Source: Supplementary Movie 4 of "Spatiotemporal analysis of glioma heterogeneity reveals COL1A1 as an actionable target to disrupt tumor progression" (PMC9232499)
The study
The authors examine how tumour cells are arranged and how they move inside malignant brain tumours, using tissue sections, gene expression, live imaging of brain slices and imaging in living mice. They also test the role of the collagen gene Col1a1.

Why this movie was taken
It is one of four movies of the tumour core (Movies 1 to 4), here without Col1a1 knockdown. Mouse NPA glioma cells (NRAS-G12V, shP53, shAtrx) expressing GFP were implanted in the brain of C57BL/6 mice. At 19 days, the brain was cut into 300 µm slices and kept alive in culture at 37 °C. Green is GFP in tumour cells; other cells are not labelled, so dark areas are not identified. Single panel, laser scanning confocal, one imaging plane within the slice. One image every 10 min for 293 cycles, about 49 h. No clock or scale bar is printed.

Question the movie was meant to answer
How do tumour cells move within the tumour core, in what directions and how fast, in different regions of the field?

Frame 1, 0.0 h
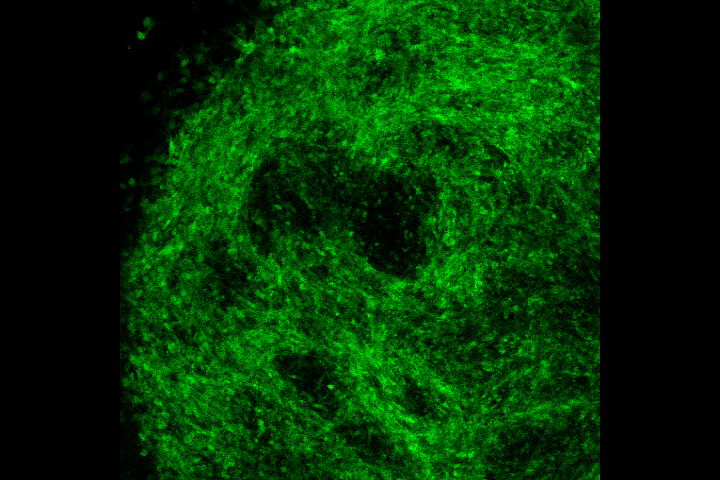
This is the core of a mouse glioma driven by NRAS-G12V, which keeps growth signalling on, with p53 silenced and Atrx lost. The tumour cells carry GFP; vessels, immune cells, other host cells and matrix share the tissue unlabelled. Glioma cells generally move by extending a process, gripping neighbours or matrix, and pulling the cell body forward with actomyosin. When crowded and elongated, they can align and travel as streams, and the collagen encoded by Col1a1 may help guide them. Here Col1a1 is not knocked down, so the movie can show how fast and in what directions cells move in each region of intact core.

At the start, tumour cells pack most of the plane, and their organisation is already uneven. In places elongated cells lie parallel in bands, some curving around a large GFP-poor area; elsewhere rounder cells show no clear common axis. That area holds only scattered, mostly small GFP-positive cells or fragments, so it could be necrosis, host tissue, a vessel space or tumour lying out of plane. Along one outer margin the dense mass gives way to loose, rounded cells. Alignment reveals a likely axis of travel, but one frame cannot tell whether cells move, or which way along it.

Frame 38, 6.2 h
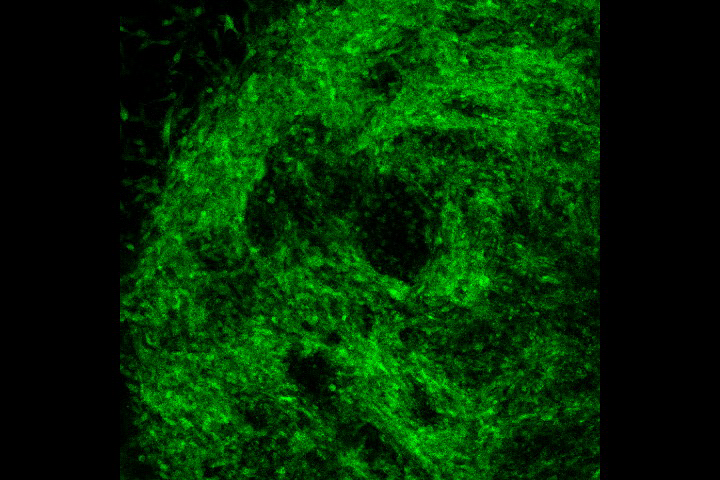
Tumour cells at the loose outer margin are switching from a rounded to a migratory form. About a quarter of the sparse cells beyond the mass are clearly elongated at the start and about half by 2 to 3 h, many with processes; by 5.5 h that share has slipped back to about a third, while some 70% more cells are in view. The dense edge beside them has thinned slightly, so some probably crawled out of it, although cells entering the focal plane could add to the count. Rounded cells that regain adhesion typically rebuild actin-driven protrusions, so this may partly be recovery from slicing.

Bright cells that can be followed along the margin glide parallel to the edge, some one way and some the other; from 4.5 h one long spindle slides along it toward the lower margin. Inside the core, the main bands keep their places and axes while the fine pattern of cells within them changes, so cells move or swap neighbours within a lasting architecture. The large GFP-poor area also persists: the tumour band on its outer-margin side keeps a sharp border, while cells fill in patchily along its opposite flank. Tumour cells are therefore not closing it evenly, and its identity remains open.

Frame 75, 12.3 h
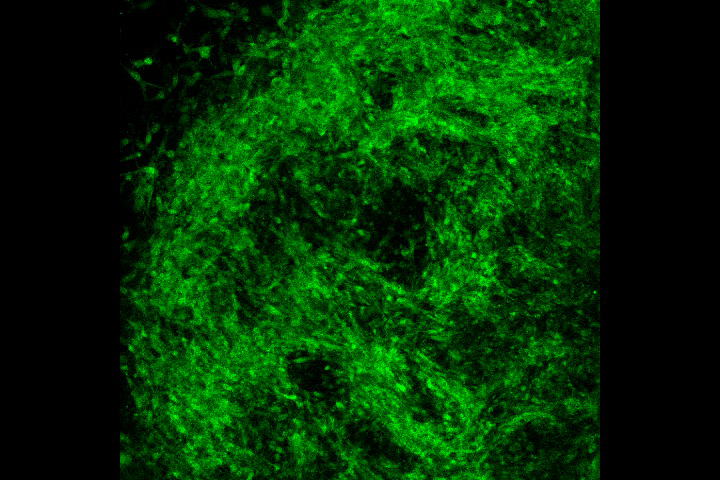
Tumour cells are now colonising the large GFP-poor area in both halves. Elongated and branched cells appear in the half nearest the outer margin from about 8 to 9 h, and the deeper half loses nearly half of its empty area by 12.3 h, although it stays the emptiest. The adjoining band keeps a fairly sharp inner border until about 11 h, then by 12.3 h it grades into loosely spaced cells, so the sharp border noted earlier was temporary. A smaller gap farther into the core stays open, so a general focus shift is unlikely to explain the filling, though cells rising into the plane could contribute. Penetrable tissue, such as host or damaged tissue, now fits better than an intact vessel lumen.

Beyond the outer margin, cells carry longer, branching processes but stay sparse, as if probing rather than advancing as a sheet. Within the core, the main aligned bands hold their axes while their cells rearrange, mostly by moving along the band with hardly any net flow. Along the margin most of the few cells that can be followed head toward its lower end, too few to call a net direction.

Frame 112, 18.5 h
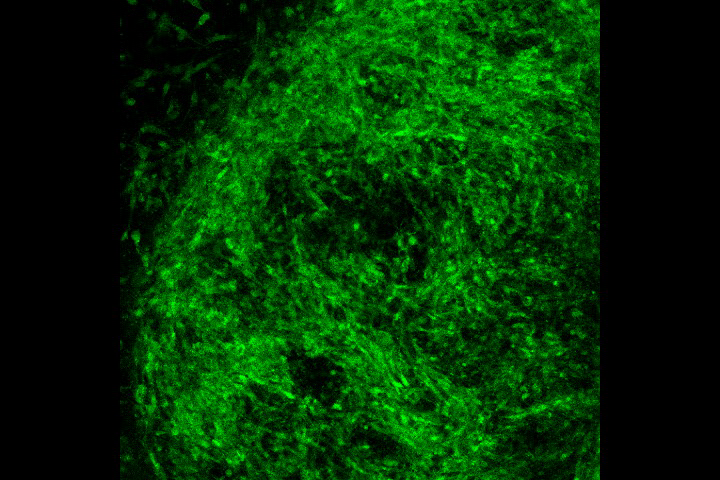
Tumour cells along the lower outer margin are turning parallel to the edge of the mass, joining the upper stretch, where partial edge-parallel alignment was already present at 12.3 h. From about 15 h more of them are spindle-shaped and lie along the border, which becomes smoother. Crowded elongated cells tend to orient along a boundary, so crowding, tension or matrix fibres may be guiding them. Cells followed along the margin travel both ways; one spindle just outside it glides away from the lower margin by more than a cell length. Meanwhile the dense edge draws back by nearly a cell length, although tracked margin cells do not shift inward, so rim cells probably disperse, dim or leave the plane.

Cells near the margin exchange places fastest: within half an hour their fine pattern is mostly replaced, whereas the deepest core keeps more of its pattern. The large GFP-poor area goes on filling in its outer half, threaded by spindle cells, but no longer in its deep half, where by 14 h cells ring a small void and rounded cells are present at 18.5 h. A small gap in the band above it has largely filled, but the one farther into the core persists. The outer band's inner border, blurred at 12.3 h, is distinct again in its upper part at 13 to 14 h.

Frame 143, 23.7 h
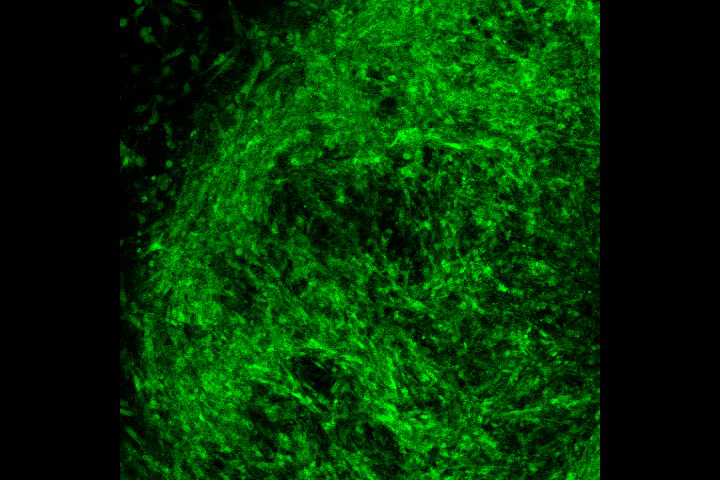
Tumour cells at the upper outer margin reach their tightest edge-parallel alignment so far. Patchy at 18.5 h, this band becomes a broad sheet of long, parallel cells curving with the border from about 21 h, clearest at 22.8 to 23.7 h. Beyond it cells stay sparse and the dense edge draws back slightly further, so the change is reorientation within the mass rather than invasion. Along the lower margin alignment is weaker, and several spindle cells lie obliquely. The few margin cells that can be followed go both ways.

The smaller gap nearer the lower margin is being wrapped by elongated cells. Its ragged rim becomes a smooth oval by 21 h, then spindle cells line its flank and the opening narrows. Cells may be gliding around an obstacle or along matrix; its identity is still unknown.

The band between the two gaps, straight and coherent at 20 to 22 h, looks a little looser at 23 h but keeps its axis. Filling of the large GFP-poor area has stalled in its deep half. At the deep corner opposite the outer margin, a dense band of steeply aligned cells appears from about 21 h, and deep cells begin a slow shared drift toward the outer margin. A crowded stream may be pushing or growing in, though a tilting plane could also bring it into view.

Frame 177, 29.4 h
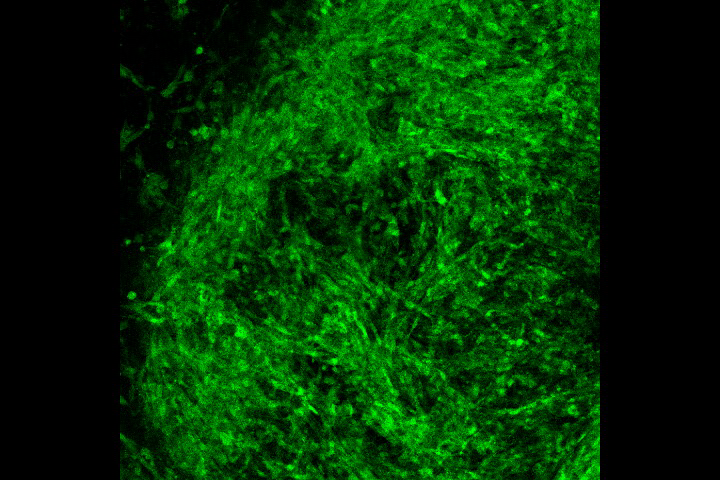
Tumour cells are breaking into the smaller gap near the lower margin as well as gliding around it. Its smooth oval opening becomes irregular by 25.5 to 26.5 h, then small bright cells or processes project into it, and by 29.4 h only dark slits remain. That makes an intact, rigid obstacle less likely; soft matrix, dying tissue or a space that cells can enter fits better, although cells could also be rising into the plane.

The band between the two gaps keeps its parallel spindle cells while its axis turns about 10 degrees steeper. At the deep end of the large GFP-poor area it meets other elongated cells at an angle, so streams with different axes probably converge or cross there. Cells followed in the inner bands move both ways along them, without net flow. The large area is not closing: its outer half still holds dark pockets against a sharp-edged band, and its deep half reopens a little near 27 h.

The edge-parallel sheet relaxes: order in its upper stretch falls from the 24 h peak, the lower stretch loses most of its alignment near 28.5 h, and the dense edge recedes a little more. The dense band at the deep corner lengthens, and cells in the deep core keep drifting slowly toward the outer margin.

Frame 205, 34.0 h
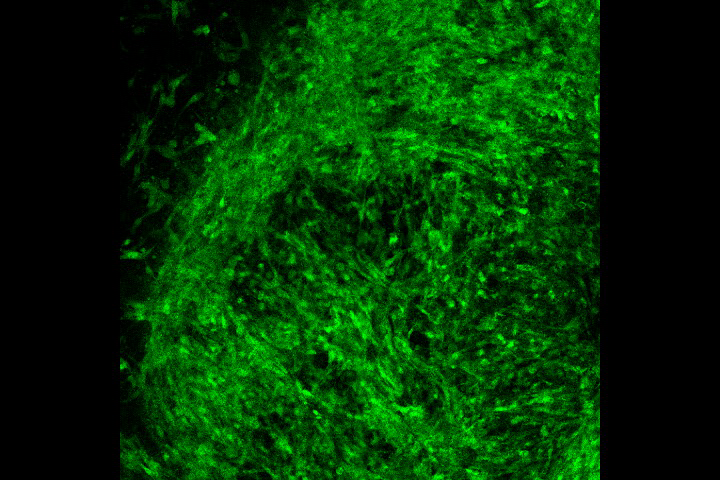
Tumour cells along the outer margin are tightening their edge-parallel alignment again, in both the upper and the lower stretch. From about 31.7 h they form long, straight, closely packed strands with a smoother border, and the sheet's inner border against the large GFP-poor area is sharp at 33.2 h. Outside, spindle and branched cells become more evident, many roughly parallel to the border. The dense edge has stopped drawing back but does not advance. Alignment that relaxes and returns along the same border supports guidance by the boundary, without identifying the cue.

The smaller gap near the lower margin reopens by 30.9 to 31.7 h, then narrows to a small round void by 34.0 h. Cells probably move in and out of it, or through the plane. A second round void is clear where the streams met, from about 31.2 h, and elongated cells curve past it. Diverging streams could have opened it, or cells may be skirting an unlabelled structure. The intervening band keeps its oblique axis while its cells rearrange. Cells followed in the inner bands again move in both directions along them, so these behave as two-way streams with almost no net transport. Deep cells by contrast drift together toward the outer margin, about one cell length in 20 h, beside the growing dense band in the deep corner.

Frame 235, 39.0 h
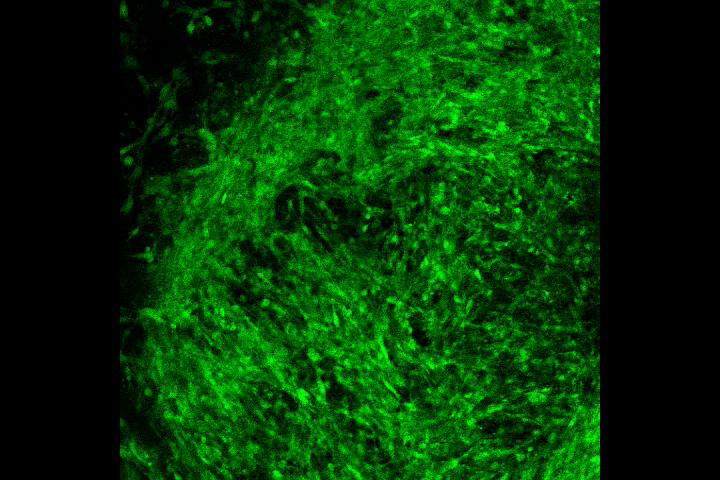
Tumour cells between the outer sheet and the lasting round void are gathering into a broader stream. Their mixed orientations give way to mostly parallel, oblique spindles from about 37.5 to 38 h, filling much of the smaller gap near the lower margin. Beside them, what appears to be the same rounded cell barely shifts from 36.5 to 39.0 h while its neighbours rearrange, and a second bright cell near the void rounds up and stays put from about 37.5 h, so motility differs between adjacent cells. Cells followed within the bands go both ways, with no net flow.

The outer sheet changes unevenly. Its upper stretch loosens at about 37 to 38 h and turns ragged, with cells projecting outward, while its lower stretch becomes more strongly edge-parallel; alignment may depend on local crowding or tension. Just outside the upper stretch, one spindle glides along the border toward the lower margin, about two cell lengths in little over two hours to 36.3 h, and most margin cells that can be followed head the same way. Spread outward is slight.

The void where streams met changes outline but keeps its place, which favours a fixed unlabelled structure over a passing split between streams. In the large GFP-poor area, long thin cells bridge or curve around sharp-edged pockets, and a new gap opens in the band above, so loosening continues alongside filling.

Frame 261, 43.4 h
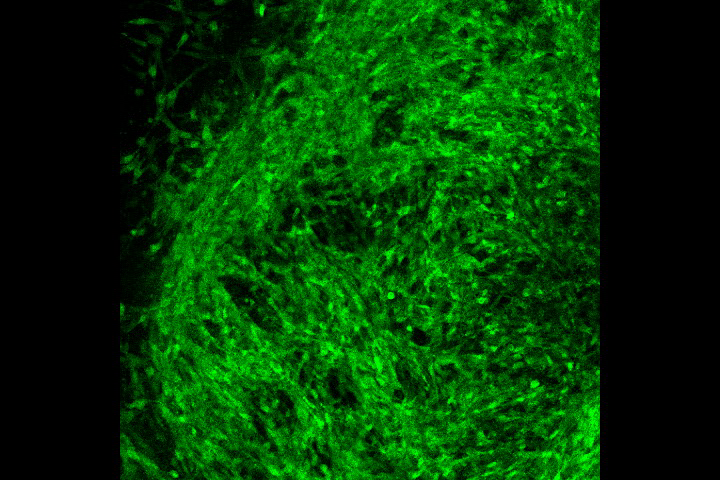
Tumour cells in the broad oblique stream are separating into bundles that stay parallel. A loose patch between the stream and the outer sheet sharpens into an elongated gap from about 41 h, its long axis parallel to nearby spindle cells, and further gaps open toward the lower margin, yet the cells keep nearly the same common axis. Cells probably slide apart along weak contacts or pull on each other, though leaving the plane would look similar. Followed cells still move both ways along the inner bands.

The outer sheet is most strongly edge-parallel along its lower stretch, near 41 to 43 h, while its upper stretch remains looser, so alignment varies along the border and over time. Beyond it, more spindle and branched cells are visible by 43.4 h, and the dense edge, after its long withdrawal, regains a small fraction of a cell length as margin cells drift slightly outward.

The lasting round void keeps its place but becomes a compact oval. Nearby, the bright rounded cell, in place since about 38 h, stays put while neighbours rearrange; it may be arrested or dying, as ordinary mitotic rounding is usually shorter. In the large GFP-poor area, the sharp pockets hold until about 42 h, then short cells break up their outer part. The dense band in the deep corner keeps growing.

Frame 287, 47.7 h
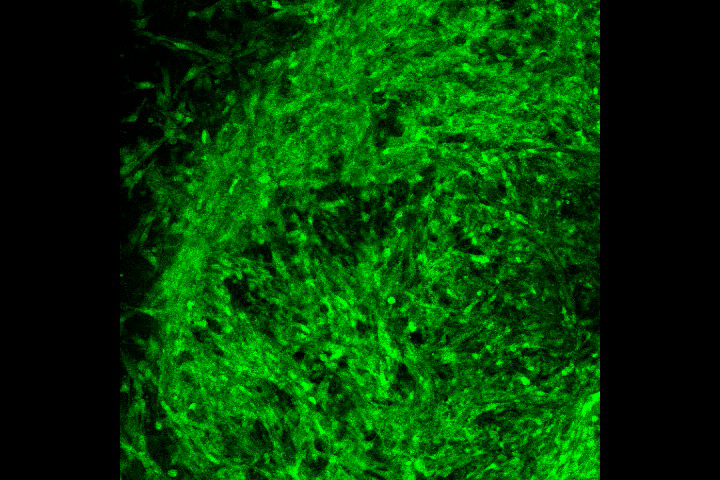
Tumour cells in the broad oblique stream are loosening from their common axis while new local groupings form. Parallel spindles are still clear at 44 to 46 h, but by 47 to 47.7 h order falls and a compact, bright strand lies steeper than the old stream, beside cells with mixed orientations; the old axis weakens without disappearing. The gap next to the strand stays open until about 46.2 h, then breaks into small pockets as cells appear between them, and the elongated gap beside the outer sheet becomes shorter and more ragged. The bundle separation I described is therefore being remodelled, probably as cells exchange neighbours, though movement through the plane could contribute.

The lasting round void holds its place, further supporting a fixed structure. The bright rounded cell nearby stays within about one cell width, now for nearly 10 h, making ordinary mitosis unlikely; arrest or death fits better.

Short and spindle cells lie through the large GFP-poor area, though its deep part is still the emptiest. In the outer sheet, edge-parallel order dips in the upper stretch near 45 h and partly returns by 47 h. Margin cells drift slowly outward and the dense edge creeps forward slightly, with long-processed cells beyond it. Cells followed along margin and bands still travel in both senses, so there is no one-way stream.

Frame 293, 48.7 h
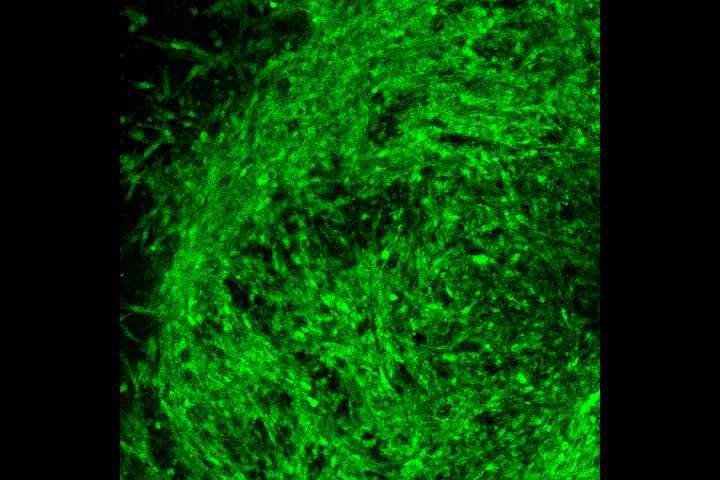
Tumour cells in the steep strand beside the lasting round void are coming apart: it is largely continuous until about 48.0 h, then thins and breaks into separate spindles by 48.7 h, so this grouping lasted only hours. The few bright cells that can be followed there mostly move less than a cell length in this hour. One near the large GFP-poor area stays put while extending a long, thin process toward it by 48.5 h, probably testing for adhesion. Another beside the void narrows and dims, by elongating or leaving the plane. The rounded cell stays almost still, again favouring arrest or death.

In the band above, cells encroach on the gap that opened earlier, while edge-parallel alignment continues in the outer sheet without further clear advance in this hour. The straight upper edge of the large GFP-poor area is probably partly an image-tile seam rather than a tissue boundary, and cells make it ragged by 48.7 h. One hour is too short to judge a net direction, but nothing in it departs from the two-way traffic seen along the bands before.

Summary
Tumour cells in this core act as a crowded, motile population: elongated cells lie in bands whose axes mostly last for a day or more, while the cells inside them exchange places within about an hour. Glioma cells generally move by protrusion, adhesion and actomyosin contraction, none of which is labelled here. At 0 h cells already lie in bands around a large GFP-poor area, with rounded cells beyond the outer margin; about half of those are elongated by 2 to 3 h, and they stay sparse. The dense edge draws back by about one and a half cell lengths by 30 h, then regains under half a length by 48 h. Tumour cells enter the large GFP-poor area from about 8 h, but filling of its deep half stalls after about 12 h. Along the margin, the upper stretch is partly edge-parallel throughout and tightest at 24 h; the lower stretch aligns from about 15 h, relaxes near 28 h and is tightest at 41 to 43 h. The oblique inner stream tightens at 38 to 39 h, splits into still-parallel bundles, and loosens at 47 to 48.7 h. From about 21 h a dense aligned band appears in the deep corner and deep cells drift toward the outer margin. Unlabelled host cells and movement through the plane may contribute.

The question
Largely, in relative units. In the outer sheet and the inner bands, cells move mainly along the local band axis and in both directions: over the whole movie, the clearly directed cells at the upper margin split 13 to 13, and the inner bands show a similar mix with almost no net flow. Two-way traffic of this kind is what modelling work calls a stream, as opposed to a one-way flock (PMC7244185). The exception is the deep core, where cells share a slow drift toward the outer margin, about one cell length in 20 h from 30 h onward. Motion is fastest among sparse cells outside and in the outer sheet, intermediate in the inner bands, and slowest in the deep core. Cells with clearly directed paths cover roughly a third to most of a cell length per hour; fast cells in crowded tissue are easily lost, so these are low estimates. NPA cells in culture also moved more slowly when dense, 11.6 against 34.8 µm per hour (PMC11095212). No scale is printed, so speeds here stay in cell lengths.

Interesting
Margin cells align and travel both ways along the border while the dense edge first recedes and then barely recovers. Crowding, tension or matrix at the boundary may favour travel along it over invasion. The alignment and two-way travel are clear, the cause a guess; tracked rim cells do not move inward as the edge recedes, so loss from the plane or dispersal is more likely than contraction. In culture, collagenase and a myosin II inhibitor dismantle such streams (PMC11095212); the same tests in slices, with second-harmonic imaging of collagen, would show whether they hold here.

The large GFP-poor area is entered by cells, so it is probably penetrable tissue, such as necrosis or host tissue, more than an open vessel. I am moderately sure cells enter in the plane, but they could rise from below. Time-lapse z-stacks with vessel, death and host-cell markers would decide.

A round void stays in place from about 31 h while streams around it change, and a nearby bright rounded cell barely shifts from about 38 h to the end. The void may be a vessel or another fixed structure, and the cell arrested or dying. Both readings are tentative. CD31 staining, with caspase and mitotic reporters, would test them.

